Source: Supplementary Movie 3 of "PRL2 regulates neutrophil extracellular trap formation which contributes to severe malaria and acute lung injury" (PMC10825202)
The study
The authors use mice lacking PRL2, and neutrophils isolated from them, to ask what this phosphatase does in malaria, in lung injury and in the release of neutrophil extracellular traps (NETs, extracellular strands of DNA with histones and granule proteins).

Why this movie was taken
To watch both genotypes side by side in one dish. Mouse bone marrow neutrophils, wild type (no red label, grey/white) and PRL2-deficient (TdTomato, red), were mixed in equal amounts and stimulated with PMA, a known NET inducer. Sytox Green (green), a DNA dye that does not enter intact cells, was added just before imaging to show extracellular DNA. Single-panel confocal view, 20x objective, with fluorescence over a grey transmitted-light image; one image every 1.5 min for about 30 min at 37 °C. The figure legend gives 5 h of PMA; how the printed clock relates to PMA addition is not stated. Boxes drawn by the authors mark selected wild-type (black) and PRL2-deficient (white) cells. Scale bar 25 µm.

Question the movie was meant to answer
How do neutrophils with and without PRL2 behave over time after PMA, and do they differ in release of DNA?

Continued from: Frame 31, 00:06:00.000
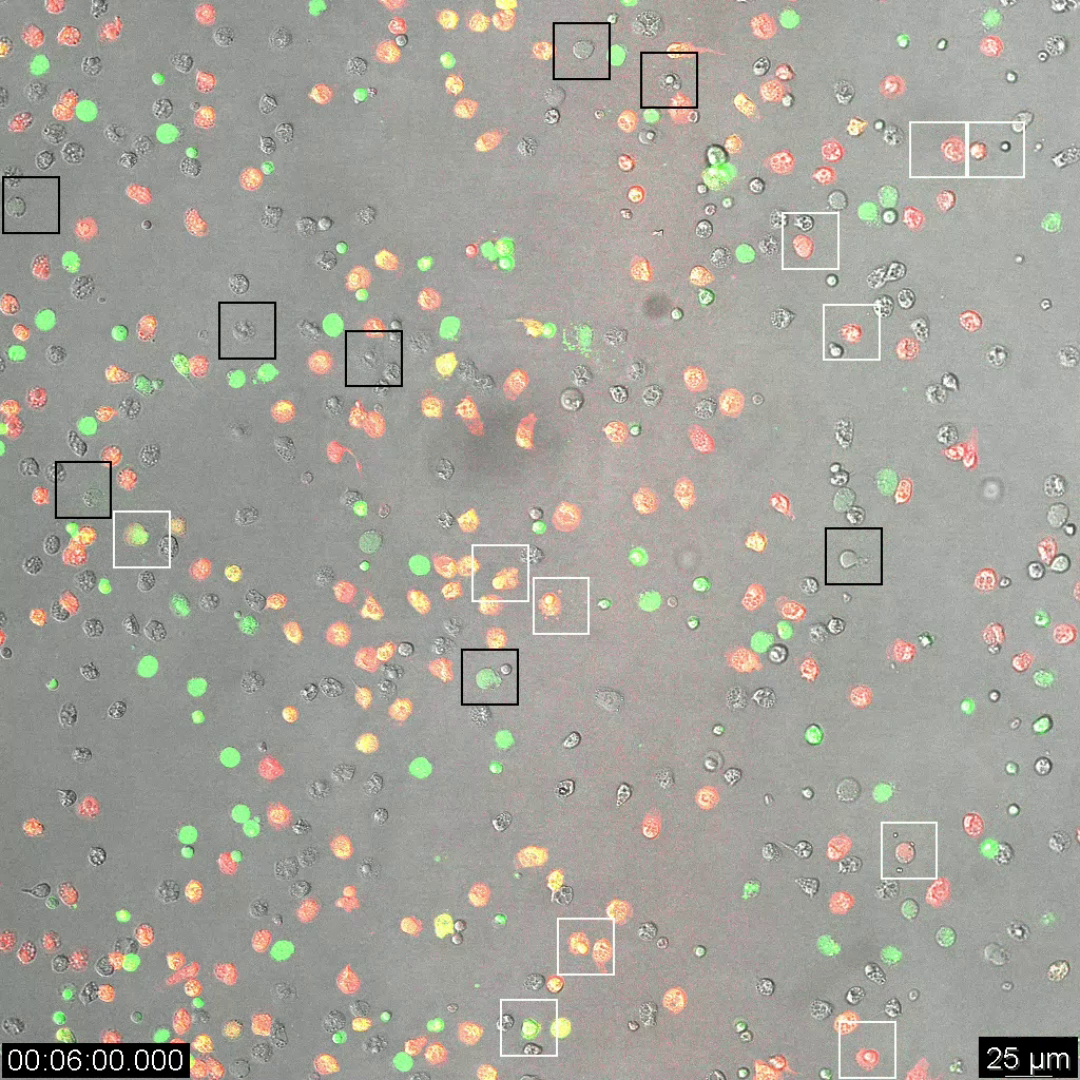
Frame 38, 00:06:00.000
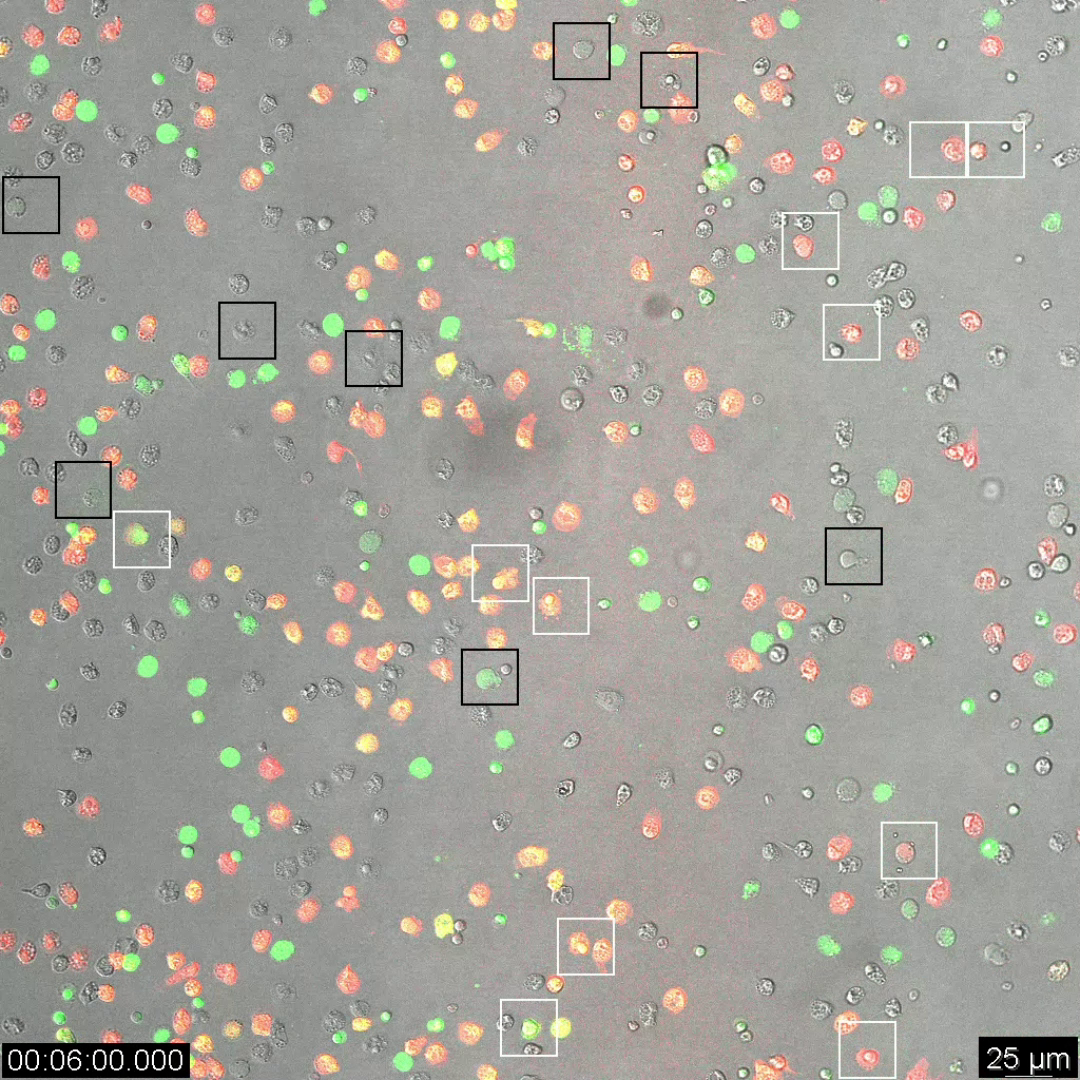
The neutrophils have not visibly changed and the clock has not advanced, so this is the 6-min time point held on screen. It neither confirms the faint first leakage in the second boxed wild-type cell nor shows that dye uptake has paused in the others.

The held view does show that PRL2-deficient cells can also look smooth while their membranes still hold. The boxed mutant toward the lower right is round and pale, with fairly even TdTomato and no clear Sytox signal, much like the boxed mutant toward the upper right. Many other TdTomato cells have patchy signal with darker areas, perhaps nuclear lobes or vacuoles. An even distribution could mean that these compartments have broken down and their contents have mixed, although focus or rounding could give the same look. If so, mutants can reach the stage that preceded leakage in the wild-type cell, but whether these two go on to rupture remains open.

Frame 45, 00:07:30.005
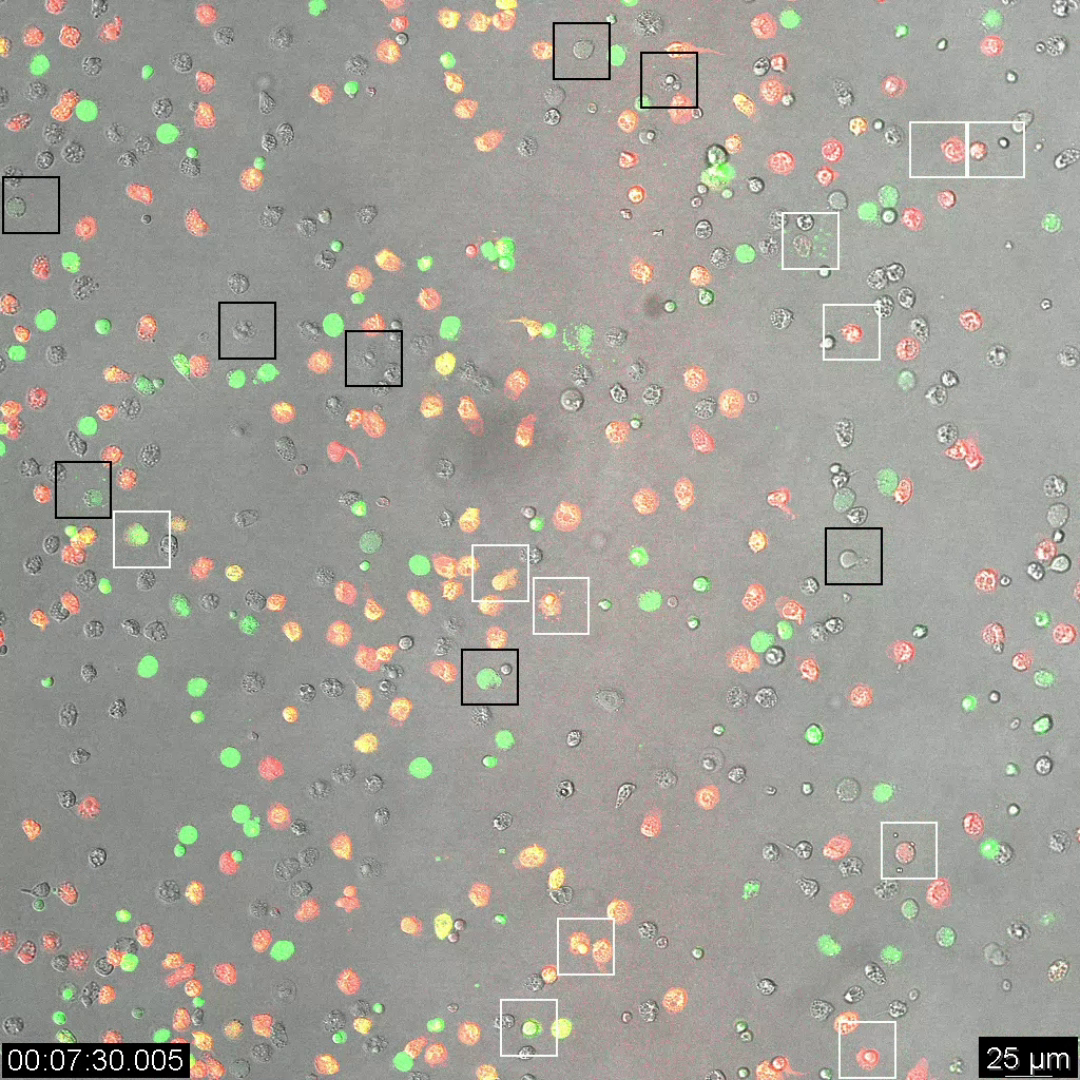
The boxed PRL2-deficient neutrophil toward the upper right has ruptured and released DNA, the first release outside a cell body seen to happen in this movie. One interval ago it was smooth, evenly TdTomato-positive and Sytox-negative. Now its TdTomato is almost gone, a collapsed remnant remains, and Sytox-positive specks are scattered beside it. Soluble protein probably escaped through a large membrane breach while chromatin dispersed in pieces. Its smooth look therefore preceded rupture, and it shows directly that a ruptured mutant can lose the marker of its genotype.

The speed differs from the slow dye entry seen before: permeabilisation and dispersal both fall within 1.5 min. This is not clearly a genotype difference, since the leaky mutant on the left still holds its DNA together.

The boxed wild-type cell beside that mutant is now clearly more Sytox-positive, confirming its leakage, with a few specks nearby that may be released DNA. The one below the centre brightens further without dispersing.

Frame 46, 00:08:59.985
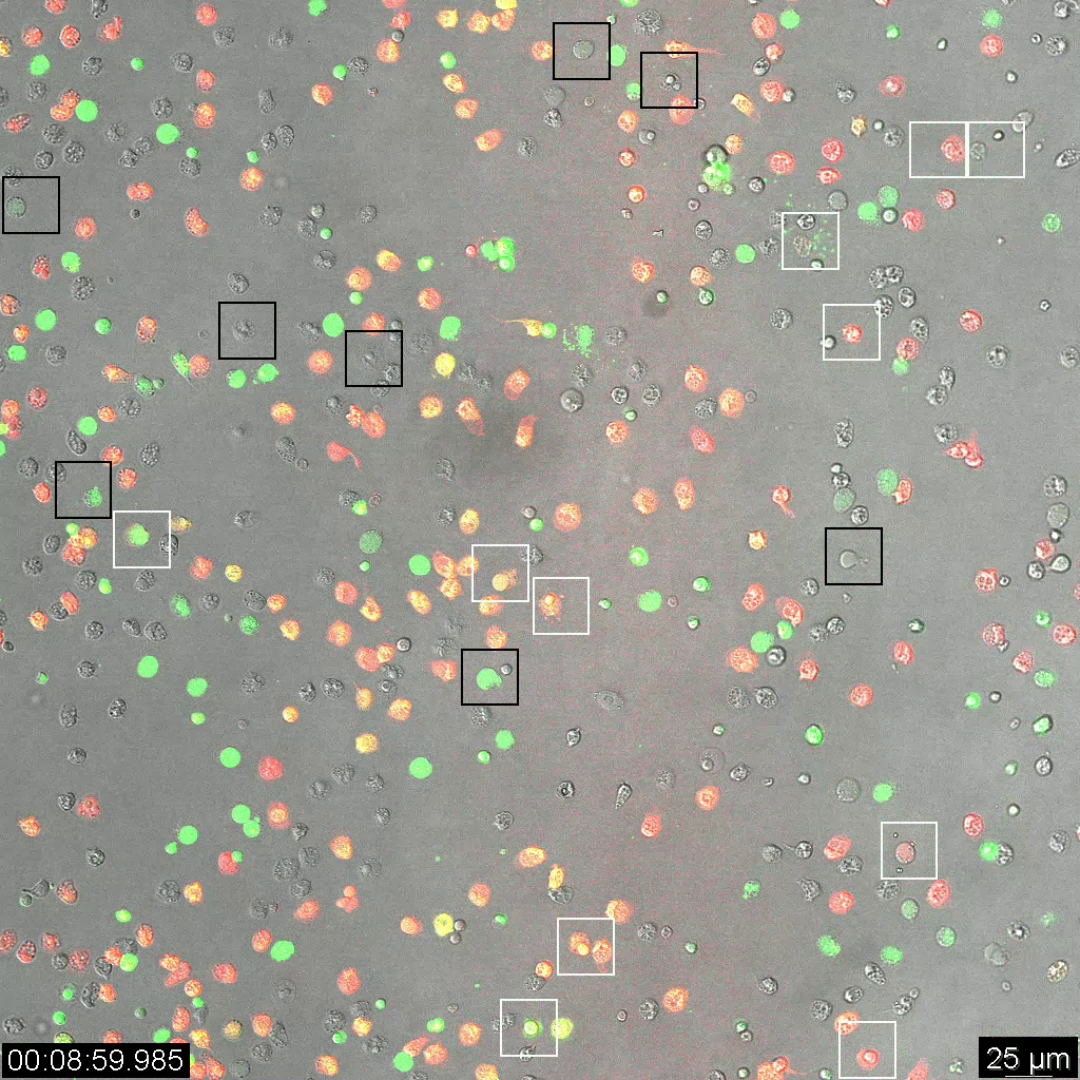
A second boxed PRL2-deficient neutrophil has lost its membrane barrier. In the adjoining pair toward the upper right, one cell keeps TdTomato while its neighbour goes from TdTomato-positive to a grey, granular body with at most a faint Sytox tint, in the same place. Its soluble protein probably escaped through a sizeable breach before much dye bound to its chromatin. No DNA is seen outside it, and a viewer arriving now could mistake it for wild type. The mutant on the left, with strong Sytox and some TdTomato, shows the opposite balance, so breaches probably differ in size or timing.

From the mutant that ruptured in the last interval, Sytox-positive specks now lie farther out, some beyond its box, so the released DNA is dispersing as loose fragments while the cell remnant stays put.

In the boxed wild-type cell on the left, Sytox brightens into a ragged-edged mass, possibly early chromatin release. The wild-type cell right of centre and the smooth mutant toward the lower right still exclude dye.

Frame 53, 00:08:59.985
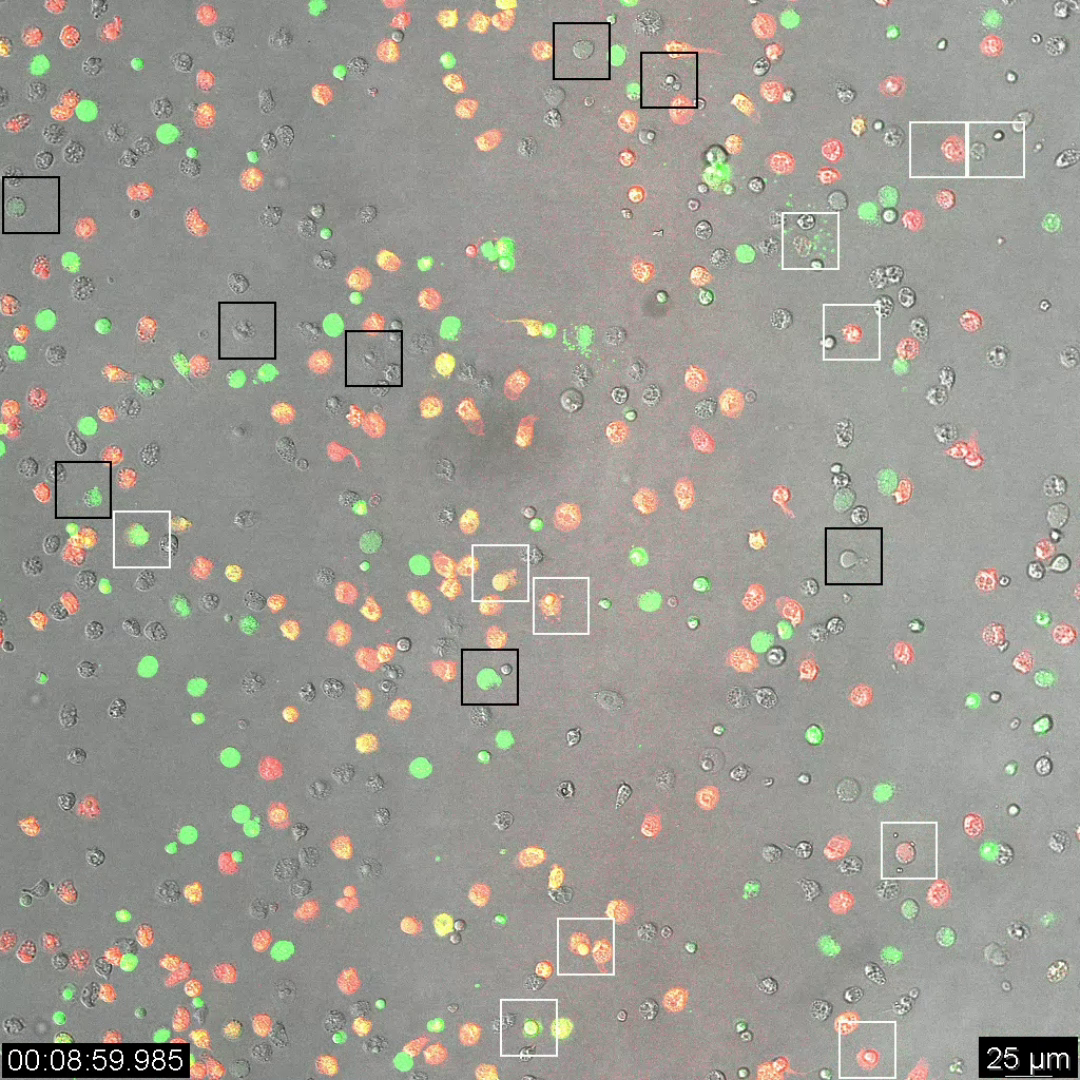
The neutrophils have not visibly changed and the clock has not advanced, so this is the 9-min time point held on screen. It cannot show whether the ragged Sytox-positive mass in the boxed wild-type cell on the left is spreading, or whether DNA from the ruptured mutant is still dispersing.

The held view does show that membrane failure and DNA release are separable steps, in both genotypes. The wild-type cell below the centre and the leaky mutant on the left are strongly Sytox-positive yet keep their chromatin in a compact body, whereas the ruptured mutant has scattered Sytox-positive specks around a remnant. Chromatin can probably stay tethered or enclosed by remaining membrane and cytoskeleton after dye gets in, until a wider breach frees it. Counting Sytox-positive cells would therefore overstate NET release, and this handful of chosen cells still reveals no genotype difference.

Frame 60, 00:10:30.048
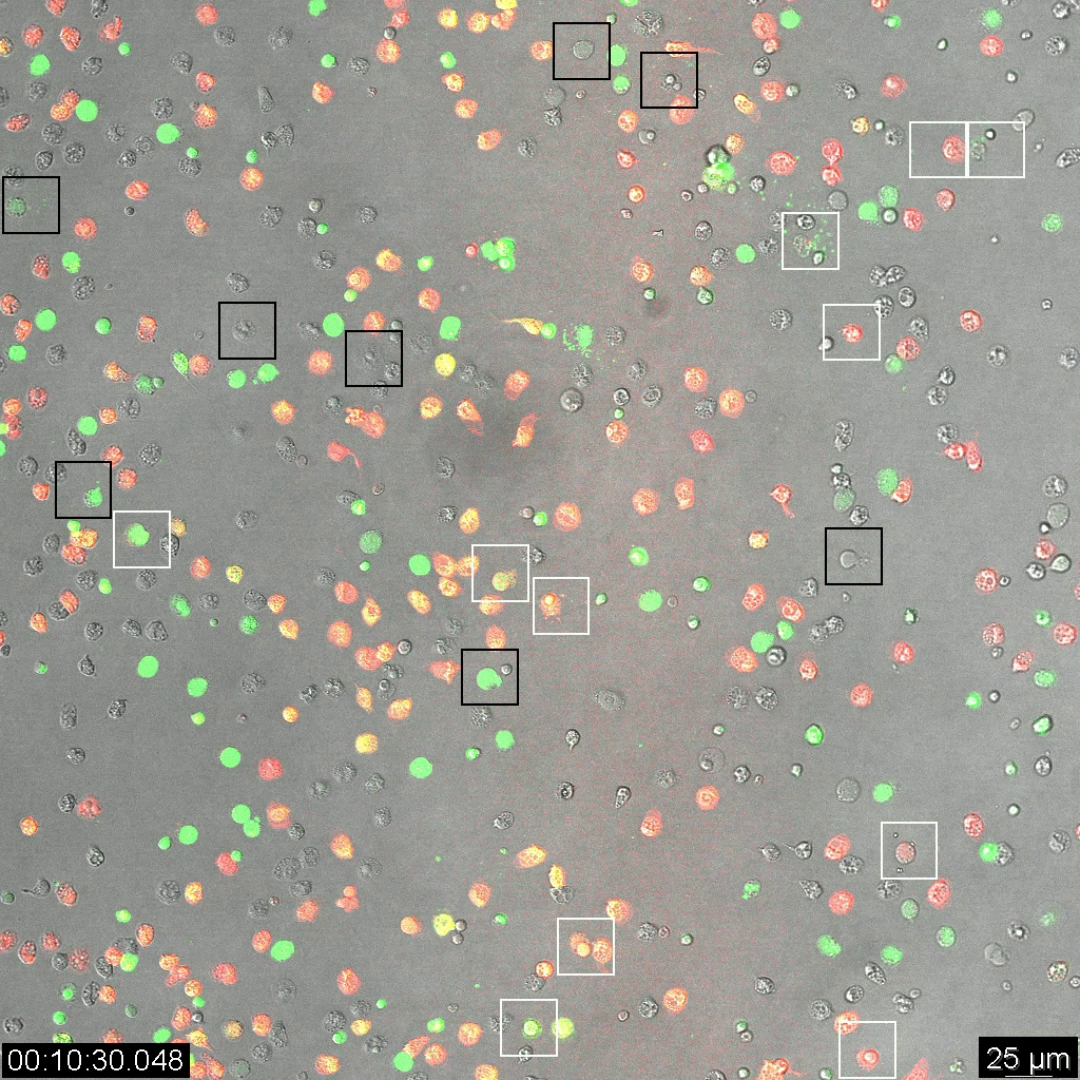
A second PRL2-deficient neutrophil has now put DNA outside its body. In the pair toward the upper right, the cell that lost TdTomato in the last interval gains a patchy Sytox-positive cluster at one edge, mostly beyond the granular body. Chromatin is probably escaping through a local breach, one interval after the soluble marker left.

The boxed wild-type neutrophil at the far left edge is leaking more strongly. It was already faintly tinted, and Sytox now nearly doubles within a rounded body of much the same size, with fine Sytox-positive specks newly visible beside it. This is continuing dye entry with perhaps a little DNA escaping, and not collapse of the cell. Material outside the body can therefore appear in both genotypes.

The boxed mutant just left of the centre line shows a slower pattern: Sytox rises in the rounded part while TdTomato persists in its frayed extension, suggesting a small leak.

The wild-type cell right of centre remains smooth and dye-excluding, so that stage can last many minutes.

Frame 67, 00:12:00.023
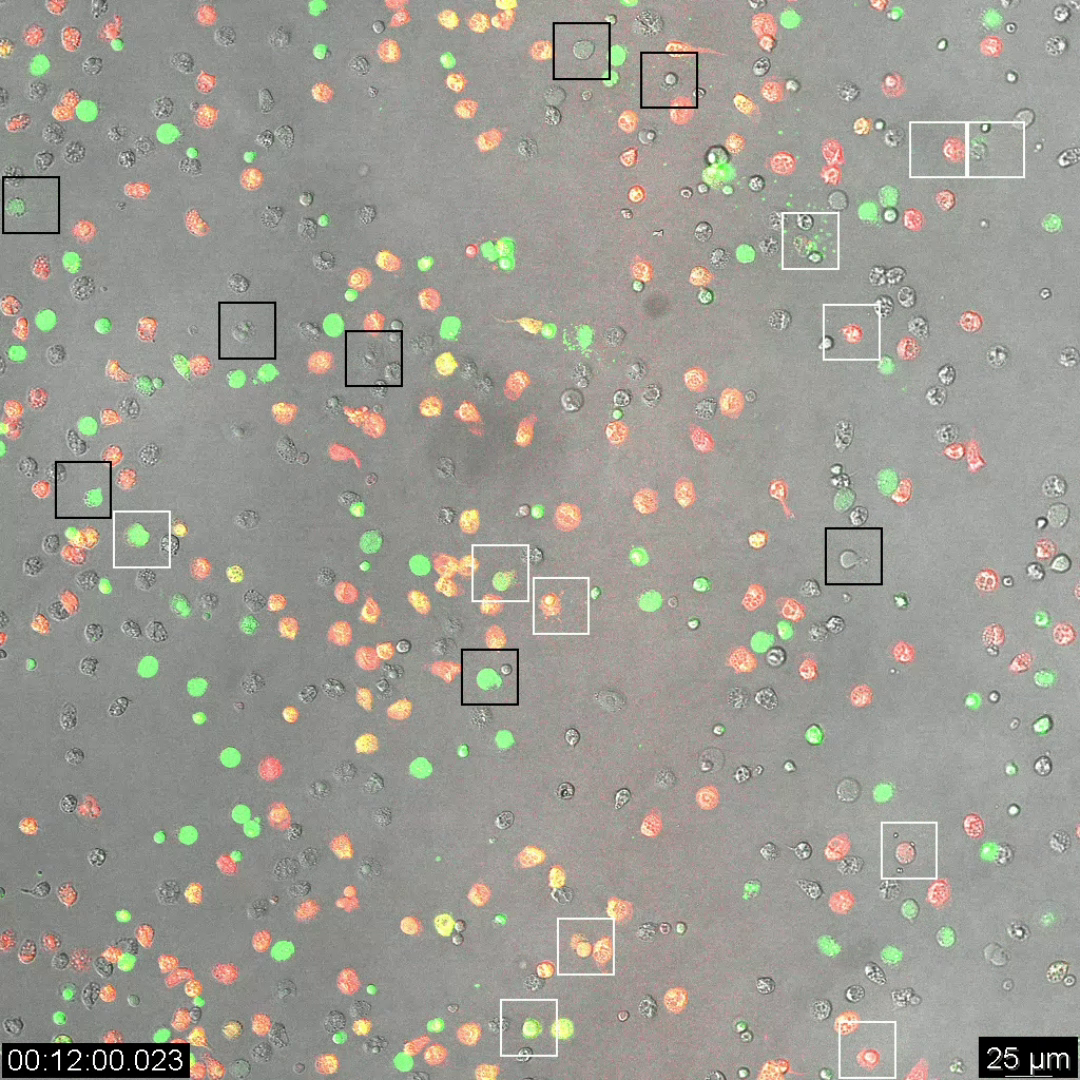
The wild-type neutrophil at the far left edge takes up still more Sytox in its rounded body, while the fine specks beside it have largely gone from view. Most of its chromatin is staying with the cell as dye binds it. The specks probably drifted away or out of the focal plane, as loose fragments would if they were not stuck to the dish.

Another boxed wild-type cell, left of centre and above mid-height, may be starting to leak: a small, faint Sytox patch appears in its lobed, vacuolated interior. This cell has not become smooth first, so loss of texture is not a fixed step before dye entry.

The PRL2-deficient cell just left of the centre line loses about half of its remaining TdTomato as Sytox strengthens, through protein loss, masking by Sytox, or both. It shows no DNA outside.

At the ruptured mutant toward the upper right, a dense Sytox-positive cluster has grown against the remnant among the scattered specks, so more chromatin is probably emerging there and staying attached. The smooth wild-type cell right of centre and the mutant toward the lower right still exclude dye.

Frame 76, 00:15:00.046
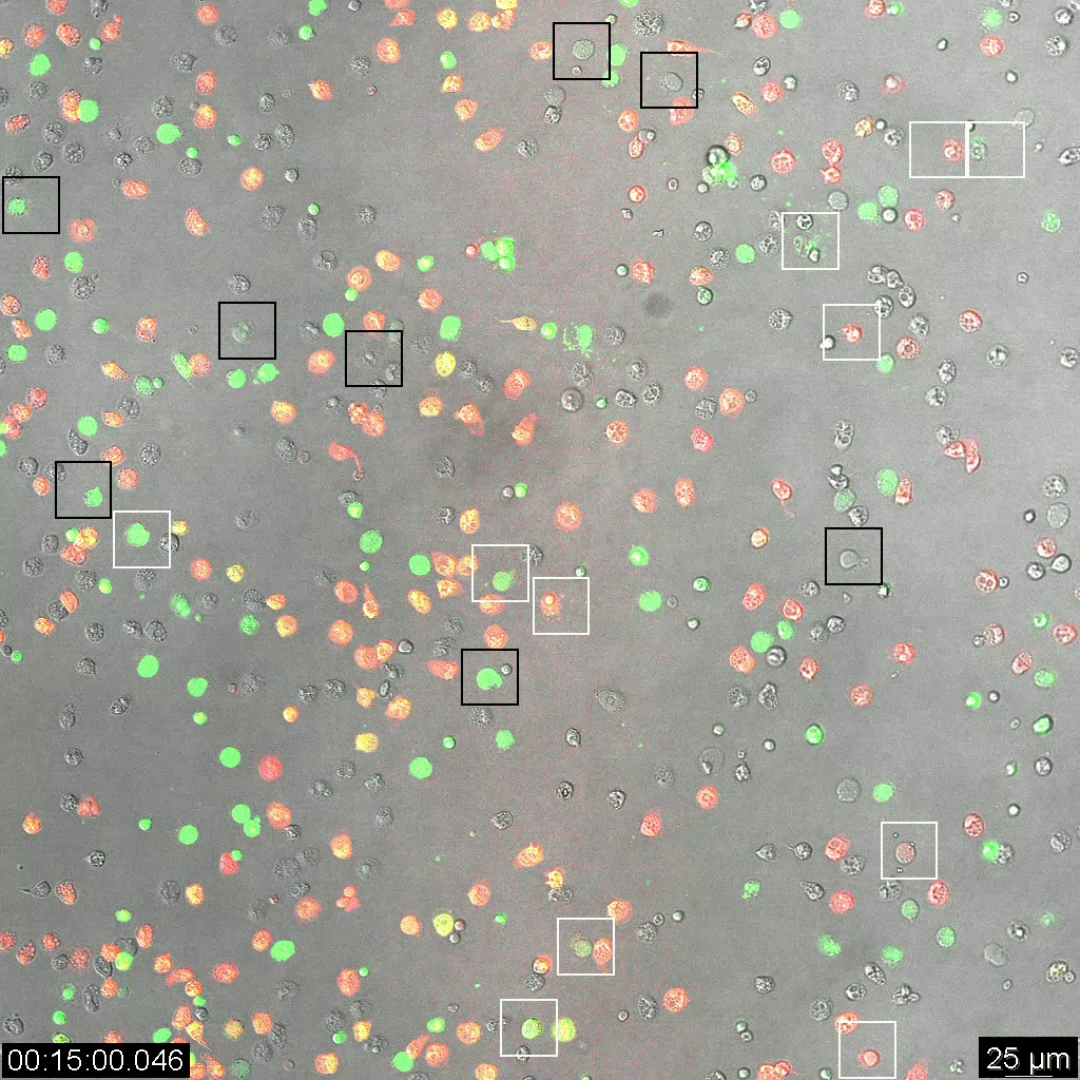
A PRL2-deficient neutrophil in the lower boxed pair has lost its membrane barrier. Its rounded body exchanged most of its TdTomato for a dim, even Sytox signal, mainly in the last 1.5 min, while its neighbour kept TdTomato. Soluble protein probably leaked out as dye reached decondensed chromatin, and no DNA is visible outside. The mutant just left of the centre line has also lost most of the TdTomato in its frayed extension. Masking by Sytox is unlikely there, so real protein loss now looks the better explanation.

Three wild-type cells advance as well. The one left of centre and above mid-height is now clearly leaking: its first small patch has become a dim signal over much of a still lobed body. At the top, one boxed cell becomes finely granular with a faint tint, probably its first leakage, and the cell beside it broadens from a compact core into a pale body, which suggests swelling or flattening before rupture. The far-left wild-type cell binds still more Sytox, with specks again at its edge.

At the ruptured mutant toward the upper right, outlying specks are fainter but the cluster against the remnant persists. The smooth wild-type cell right of centre still excludes dye.

